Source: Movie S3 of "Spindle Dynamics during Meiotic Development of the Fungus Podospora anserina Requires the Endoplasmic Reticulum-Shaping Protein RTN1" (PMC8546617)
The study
The authors tag or delete the fungus's one reticulon (RTN1) and its two Yop1-family proteins, which are ER membrane-shaping proteins, and examine ER organisation, hyphal growth and sexual development.

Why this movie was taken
It is part of the basic description of where RTN1 is found in vegetative cells. RTN1 carries GFP at its C terminus, tagged at its own chromosomal locus; the strain is otherwise wild type in phenotype. The cell is a growing leading hypha from a young colony (about 24 h) on an agarose bed, imaged live by confocal microscopy at 27°C. Three stacked panels show the same field: top, RTN1-GFP (green); middle, bright field; bottom, merge of the two. The hyphal tip points left. Printed clock in minutes:seconds, 00:00 (shown as 0000) to 05:02; 209 frames, so about 1.5 s apart if evenly spaced. Scale bar 5 µm.

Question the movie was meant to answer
Where is RTN1 located along a living hypha, and how does its distribution behave over time?

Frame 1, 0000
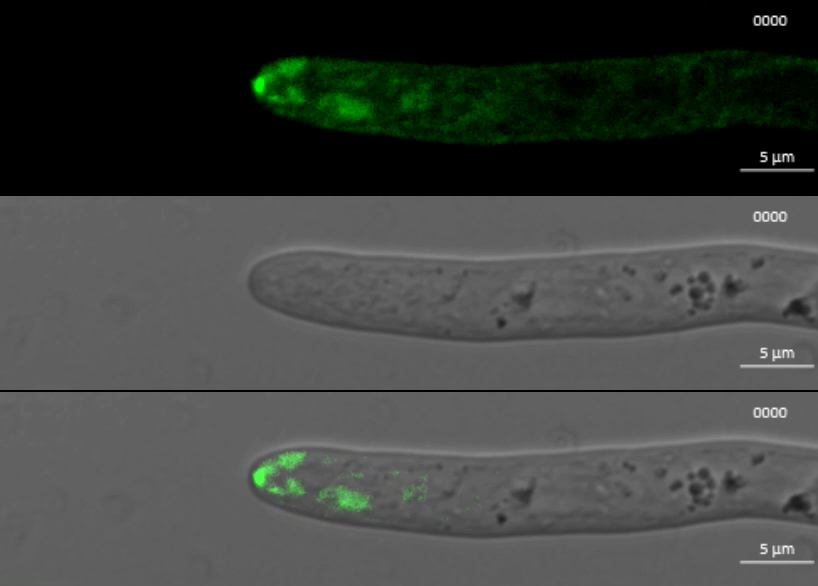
The leading hypha extends only at its tip, where secretory vesicles deliver new membrane and wall-building enzymes. In filamentous fungi these vesicles, carried along the cytoskeleton, typically gather in an apical cluster, the Spitzenkörper, before fusing with the plasma membrane. The ER behind it makes the secreted proteins and much of the lipid. Reticulons insert hairpins into the cytoplasmic face of ER membranes and bend them, favouring tubules and sheet edges. Because RTN1-GFP is made from its own locus, its signal should report where native RTN1 accumulates, and the movie asks whether that pattern persists as the hypha grows.

At this moment the hypha is strongly polarised, and so is RTN1: it is most concentrated in a compact spot at the extreme apex, with patches in the dome and a larger accumulation several micrometres behind. Fainter, mottled signal with weak peripheral enrichment continues down the hypha, consistent with a general ER network; the merge shows only the brightest part of this. The apical spot lies where a Spitzenkörper would be expected, so RTN1 is probably associated with that region, either in densely packed ER tubules or in other curved membranes, but no second marker distinguishes these. The finely granular apex and smooth, tapered outline fit an intact growing tip, though one frame cannot show extension.

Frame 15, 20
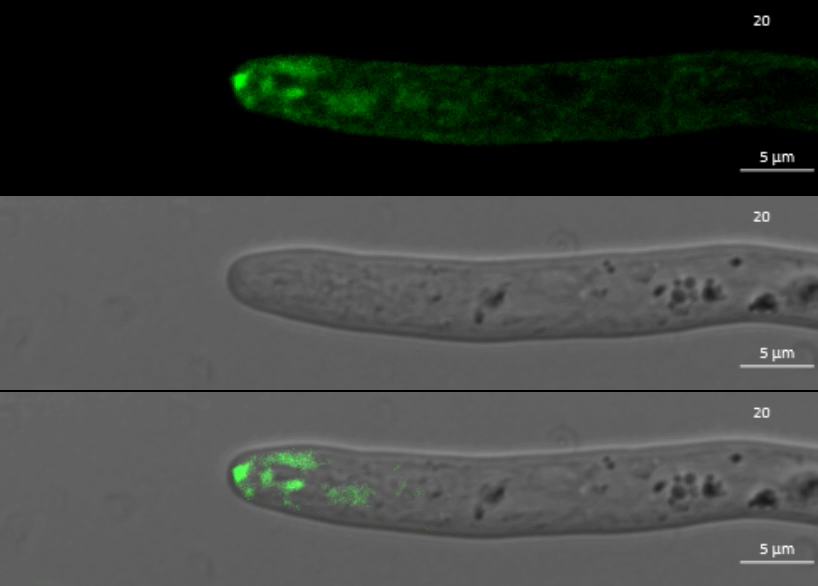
The hypha is elongating by apical growth: its tip advances about 1.5 µm in 20 s (roughly 4–5 µm/min) while the older flanks keep their position and width, so new surface is being added at the dome rather than the whole cell sliding forward. The dark organelles behind, probably vacuoles or lipid-rich bodies, move forward by a similar distance, suggesting that cytoplasm is drawn along with the tip.

RTN1 behaves as at least two pools. The apical spot keeps pace with the extending dome throughout, which supports its association with the growth machinery, probably at the Spitzenkörper. The patches behind it stay nearly in place as the tip moves on. The larger subapical accumulation dims and spreads, while compact patches sharpen or appear nearer the apex. ER membranes are probably being reorganised, with RTN1 redistributing within them, although tubules shifting through the confocal plane could contribute.

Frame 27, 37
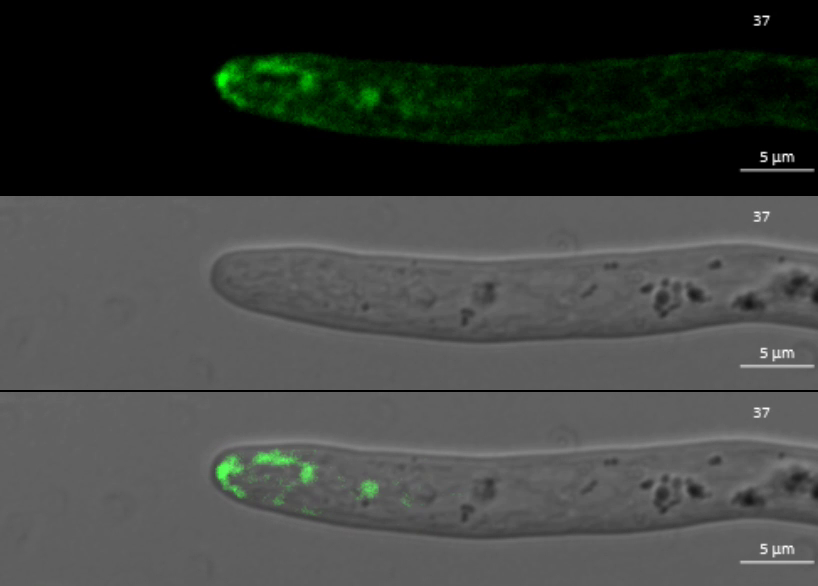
The hypha keeps extending at about 4 µm/min (roughly 1.1 µm in 17 s), and the ER-associated RTN1 behind its apex reorganises within seconds. The apical RTN1 pool again advances with the dome, and by the end it also lines one apical flank as a short crescent. This fits a pool held at the growth site by continual rebuilding or transport, though a single confocal plane could be catching different parts of it.

Just behind, separate patches link by about 00:29 into a nearly closed loop around an RTN1-poor space. Within the next 5–8 s the loop's front and inner parts fade, leaving a hook: a strip along one flank that ends in a rear patch. ER tubules or sheet edges may be joining and then parting around an organelle or vesicle-rich cytoplasm, but bright field shows no distinct body there. Farther back, the diffuse accumulation condenses from about 3 µm across to a focus of about 1.5 µm, so its earlier spreading was not simple loss. This focus falls farther behind the tip while the dark organelles drift forward, so bulk cytoplasmic flow alone cannot explain the pattern; local ER remodelling is more likely.

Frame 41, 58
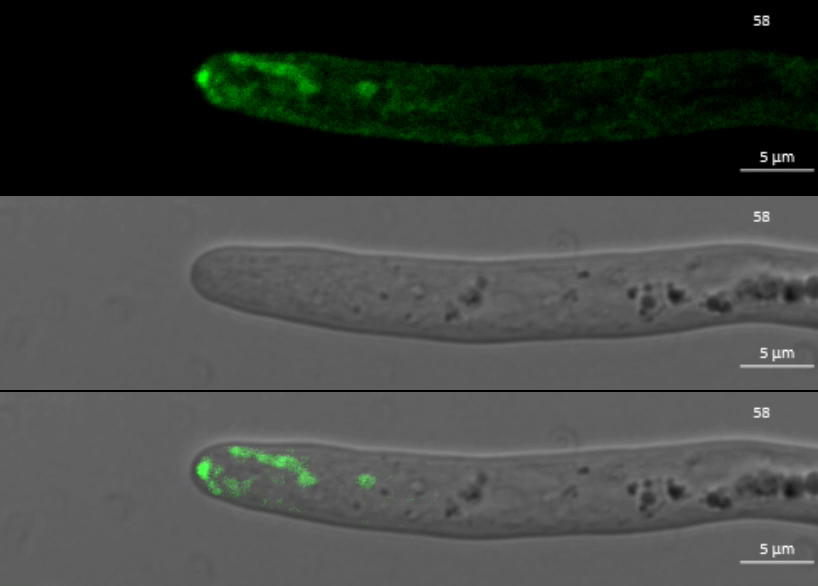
The hypha keeps its apical RTN1 pool with the growth site while rearranging the ER just behind it. Extension is steady at about 4 µm/min (1.3–1.4 µm in 21 s), and the flank crescent gives way to a compact apical spot that never leaves the dome. The crescent was therefore a transient shape, and association with the Spitzenkörper region remains likely but unproven.

The hook also proves short-lived: a gap opens between the flank strand and the rear patch, and the two join again by 00:58 into one oblique band along that flank. The band's front reaches forward about as far as the tip advances while its rear end barely moves, so ER tubules or sheet edges are probably extending or fusing toward the apex, although membrane shifting in focus could mimic this. The focus farther back moves forward only about 0.3 µm while most dark organelles drift tipward by 0.9–1.5 µm, suggesting that this RTN1-rich ER is anchored, perhaps to the cortex or cytoskeleton, against the forward flow.

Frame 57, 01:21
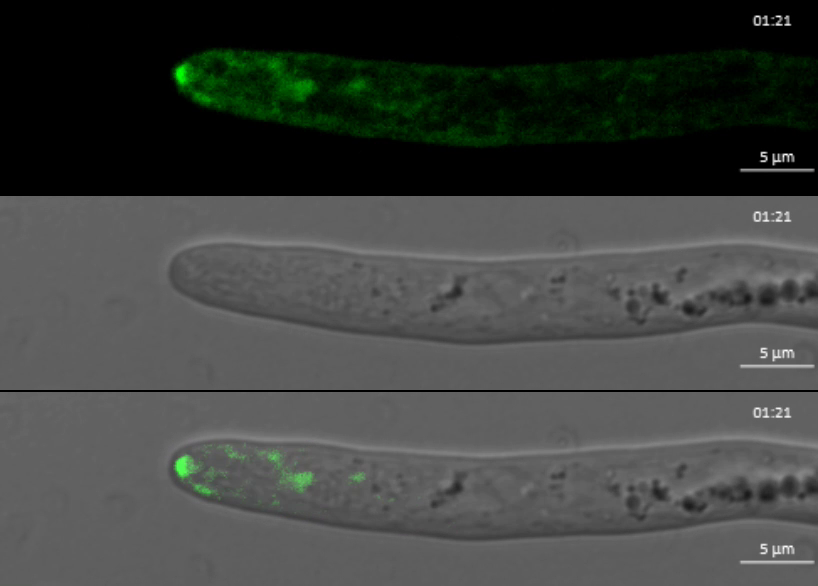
The hypha holds RTN1 at its growing apex while the ER behind keeps being reorganised. Growth remains steady at about 3.7 µm/min (1.4 µm in 23 s). The apical pool travels with the dome, stretching briefly into a crescent down one flank before ending as a broader, bright apical spot with a separate flank patch. Because such a crescent also formed earlier, this pool probably alternates between compact and spread states around the Spitzenkörper region, although focus could contribute.

The oblique band does not last: it thins and fragments from its front, while its rear end becomes a patch about 2 µm across. RTN1 may be redistributing within continuous ER membrane, or the tubules and sheet edges may be regrouping. The small focus farther back fades slightly while the faint network 13–30 µm behind the tip keeps its brightness, so uniform bleaching is not the cause. The focus also moves forward by about 0.5 µm, against 1.3–1.5 µm for the dark organelles, so my earlier suggestion of firm anchoring should be softened to loose tethering or drag.

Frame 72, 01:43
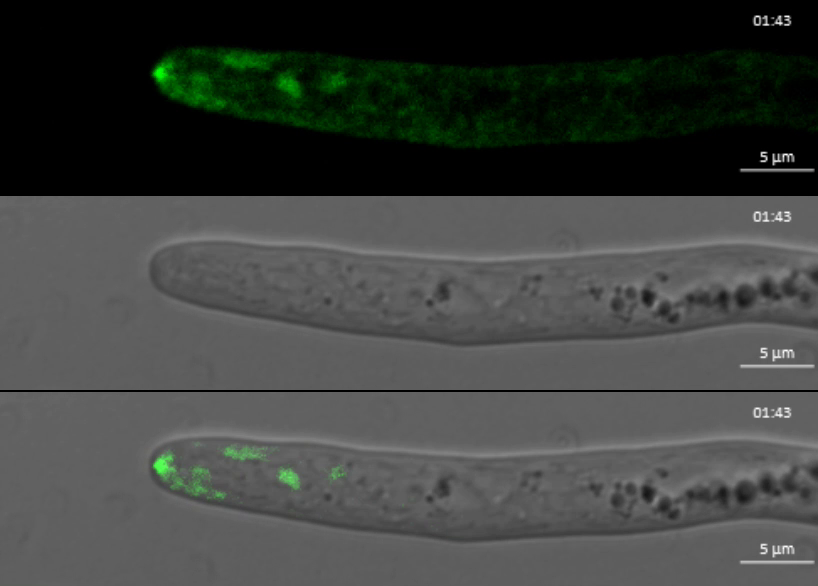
The hypha keeps extending at about 3.7 µm/min (1.4 µm in 22 s) while the ER behind its apex resolves into separate RTN1-rich domains. The apical pool tightens to a smaller spot at the extreme tip, and a mottled region develops behind it toward one flank. This again fits a pool switching between compact and spread states at the growth site.

The 2 µm patch loses its arm toward the opposite flank and condenses within about 10 s into a compact body, while fragments along that flank join into a strip about 3 µm long. Probably tubules and sheet edges are regrouping, or RTN1 is clustering within continuous ER, although focus could contribute.

The focus farther back persists as a diffuse patch, so its earlier fading was not permanent loss. It advances about 1.4 µm, roughly with the tip and within the dark organelles' range (0.9–1.8 µm), whereas the compact body moves only 0.6 µm. Any tethering is therefore temporary and local, and neighbouring ER domains move independently.

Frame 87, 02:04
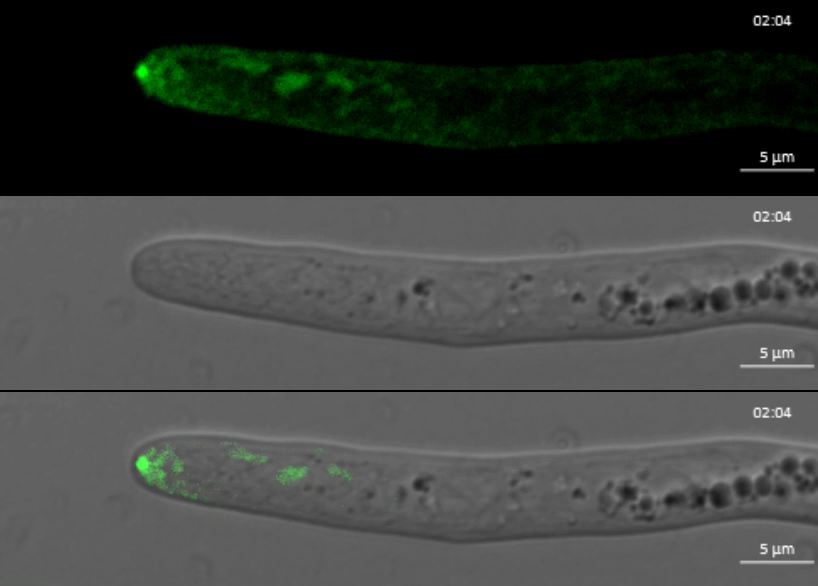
The hypha keeps RTN1 at its advancing apex while the RTN1-rich ER domains behind it change shape and resist the forward flow. Growth continues at about 3.4 µm/min (1.2 µm in 21 s), and the apical spot moves with the tip without any visible interruption. The mottled region behind it thins into a strip along one flank within about 14 s, then fades as small patches gather close behind the spot. RTN1-bearing membranes are probably being regrouped toward the growth site, although focus could contribute.

The compact body first elongates across the hypha, then comes to lie along its axis, so its membranes have been reoriented or reshaped; its centre moves only about 0.2 µm. The diffuse patch behind it, which had been travelling with the tip, goes forward about 0.3 µm more until 01:48 and then turns back by about 0.6 µm, whereas dark organelles farther back advance about 1.2–1.7 µm. Flow cannot produce that reversal, so this ER is probably being pulled back or rebuilt rearward, perhaps along the cytoskeleton. Bright field shows a small focus shift near 01:47, which could alter shapes but is less likely to give a retreat lasting many seconds. The opposite flank strip meanwhile dims and narrows.

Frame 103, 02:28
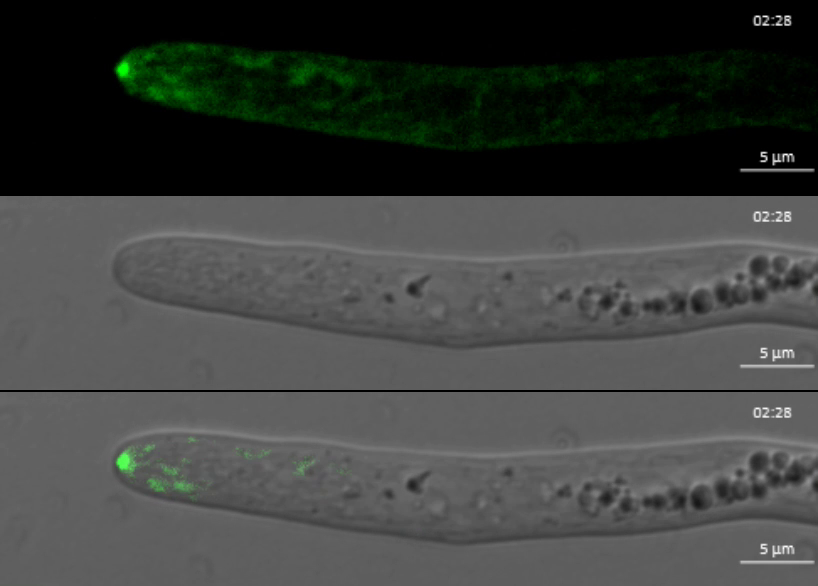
The hypha holds a compact RTN1 pool at its apex while the ER behind it shifts from dense patches to a more open arrangement. Growth continues at about 3.2 µm/min (1.3 µm in 24 s), and the apical spot travels with the tip and stays compact, so spreading into a crescent is not needed for steady extension.

Just behind it, RTN1 gathers briefly into a small patch, which disperses by about 02:20 as signal builds up along one flank 2–4 µm from the tip. The compact body holds still until about 02:16, then loosens. Its centre shifts about 0.7 µm away from the tip and, by the end, it links with the diffuse patch into an open loop, an arch over an RTN1-poor space. Forward flow cannot cause that rearward shift: most dark organelles advance 1.3–1.5 µm, and even the cluster nearest the tip, which lags here, moves forward by about 0.5 µm. ER tubules or sheet edges are probably opening and rejoining, possibly around an organelle not visible in bright field, although focus could contribute.

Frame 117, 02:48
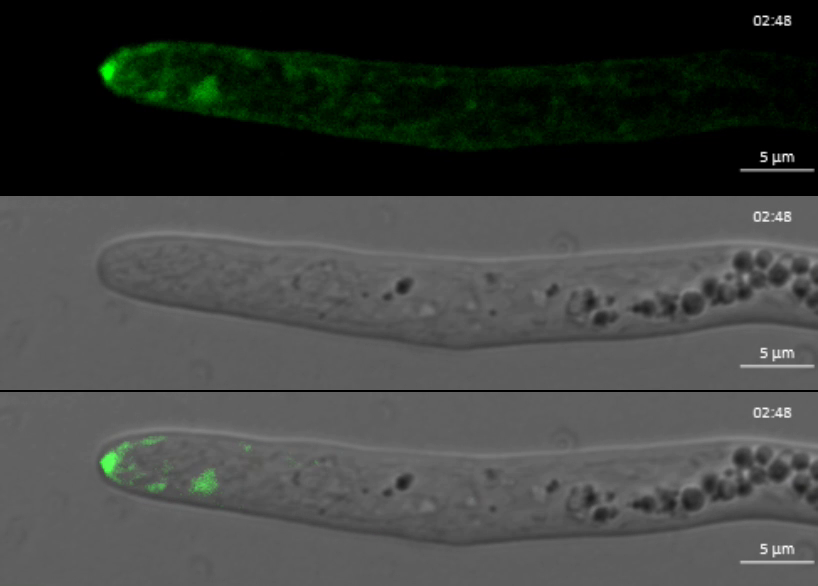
The hypha builds a new dense RTN1 domain in its subapical ER while the looped one farther back comes apart. Growth continues at about 3.3 µm/min (1.1 µm in 20 s). The diffuse signal along one flank condenses at its rear end within about 10 s. By 02:38 it forms a focus that brightens and extends inward to about 2 µm across, while the strip in front thins to a small patch. The focus then stays put as the tip moves on, like earlier domains, so this ER seems to be held again. RTN1-rich membranes probably cluster there, although focus could contribute.

The loop loses contrast over the same period. A rounded profile, perhaps a vacuole or nucleus, is visible in bright field near its former position, but no RTN1 ring matches it, so the loop's contents remain unknown.

The apical pool never leaves the tip. It broadens from a compact spot, with arms trailing along the dome, so compactness was again temporary.

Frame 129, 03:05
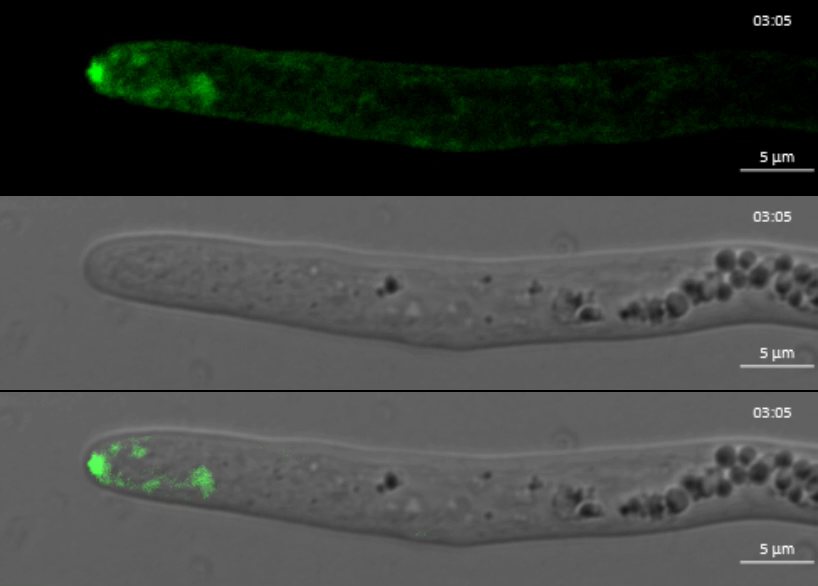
The hypha keeps a dense RTN1 domain fixed in its subapical ER while remodelling the membranes between that domain and the growing apex. Growth continues at about 3.3 µm/min (0.9 µm in 17 s), and dark organelles behind advance 0.9–1.2 µm. The focus moves no more than about 0.2 µm, so RTN1-rich ER is again held against the forward flow or renewed in place. It tightens slightly until about 03:00, then broadens again.

The arms trailing from the apical pool shrink back over the first 9 s, leaving a compact spot that travels with the tip. From about 03:00, patches appear behind it along one flank, while signal along the other strengthens into a strip reaching back toward the focus. ER tubules or sheet edges may be linking these domains, although focus could contribute.

The rounded bright-field profile loses its outline within about 9 s, probably by leaving focus or changing shape, so it remains unidentified.

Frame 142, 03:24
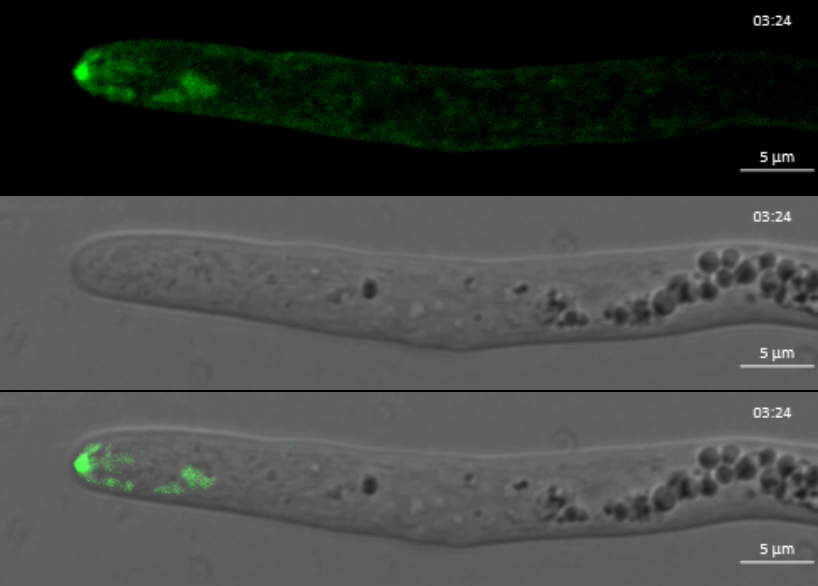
The hypha regroups its subapical ER by bringing two RTN1-rich domains together from opposite directions, while separate membranes reorganise behind the apex. Growth continues at about 3 µm/min (0.9 µm in 19 s), somewhat slower than at the start. The focus gives way for a few seconds: its centre shifts about 0.7 µm tipward by 03:14–03:17 as it condenses, then holds there and spreads rearward again. The flank strip does not become a continuous bridge: part of it condenses by about 03:11, shifts roughly 1 µm rearward in all, and elongates into the focus by 03:24, leaving a gap toward the tip. The focus's step could be a brief release into the forward drift, but the strip's movement opposes that drift, so ER tubules or sheet edges probably retract or fuse toward one another, although focus could contribute.

From about 03:14, RTN1 lines both flanks behind the apical spot, so this pool again gains trailing arms without leaving the growth site. One dark organelle advances about 1.5 µm, against 0.9–1.1 µm for most others, so local flow or motor transport probably adds to growth-coupled drift.

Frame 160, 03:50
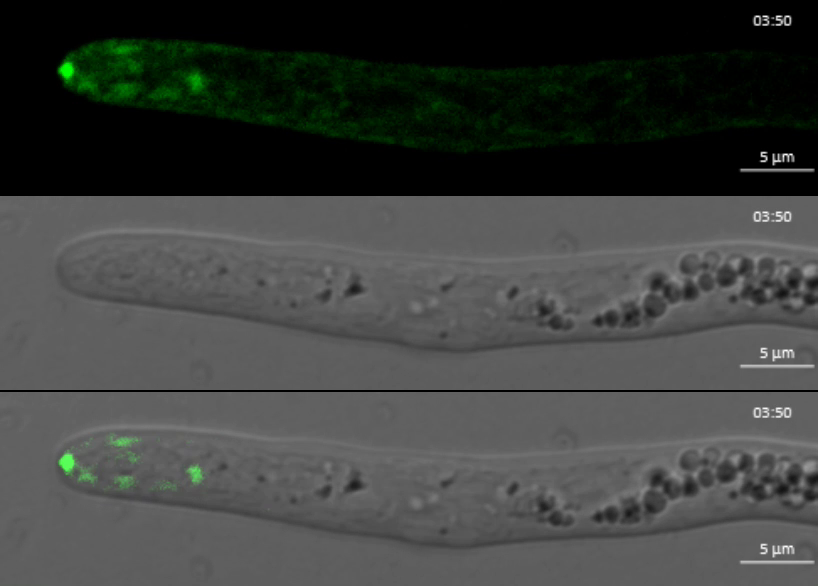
The hypha slows its extension and concentrates its apical RTN1, while the ER behind breaks into separate domains. The tip advances about 1.1 µm in 26 s (roughly 2.4 µm/min), continuing the gradual decline. Because the apical pool stays bright and becomes more compact, this slowing is not accompanied by its loss; the cause is unknown.

The trailing arms thin from about 03:33 and separate from the spot. By 03:42–03:50, RTN1 instead forms patches along both flanks, mostly 3–5 µm behind the tip. Some of these membranes are probably left behind as the apex advances, then regroup, although focus could contribute.

The held focus stays within about 0.5 µm of its place but shrinks from roughly 2.5 to 1 µm. The patch that had joined it separates again, so that merger was temporary. Dark organelles still advance 0.6–1.2 µm, so forward flow continues past this ER, again favouring local tethering or renewal in place.

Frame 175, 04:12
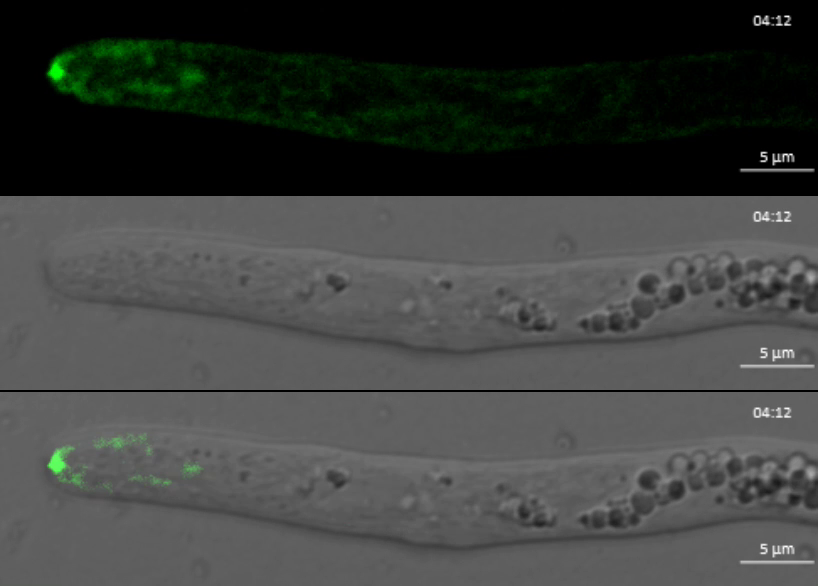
The hypha continues to slow, while RTN1-rich ER behind its apex links up around a poorly labelled core. The tip advances about 0.7 µm in 22 s (roughly 2 µm/min, half the early rate), yet the apical pool stays bright and at the growth site. By 04:09–04:12 it again has short arms along the dome.

Patches along one flank are already merging by about 03:55 and by 03:58–04:01 form a wavy strand reaching the held focus. By 04:05, RTN1 lines both flanks, with little in between. ER tubules or sheet edges are probably fusing or extending between domains. The bright-field focus begins to shift at about 03:58 and moves most between 04:01 and 04:03, so only the start of the linking is free of it; the completed strand, the paired flanks and the lengthwise strands now clearer farther back may partly reflect a new plane.

The held focus moves only about 0.3 µm but dims and spreads, whereas dark organelles advance 0.7–1.4 µm. Forward transport therefore persists despite slower tip growth, and this ER still resists it.

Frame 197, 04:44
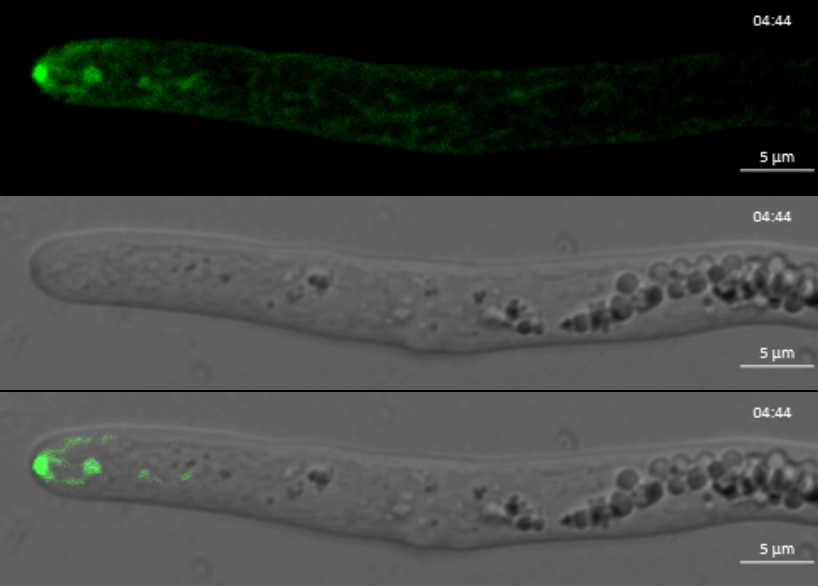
The hypha keeps growing at about 2 µm/min (1.0–1.1 µm in 32 s), so its slowing has levelled off for now, and it builds a second dense RTN1 domain close behind the apex. The apical pool stays bright and travels with the dome. RTN1 along one flank condenses by about 04:22, loosens and spreads inward by 04:38, then gathers by 04:44 into a focus about 1.2 µm across, near the hyphal axis and 3.5 µm behind the apical spot. ER tubules or sheet edges are probably regrouping there, although bright field shows another shift in focus around 04:22.

The strand reaching the older focus shortens into a patch and then separates, and the paired flank linings break up, so those links were temporary too. The older focus weakens but moves no more than about 0.5 µm while dark organelles advance 1.3–1.4 µm. This again favours local tethering or renewal in place over passive flow.

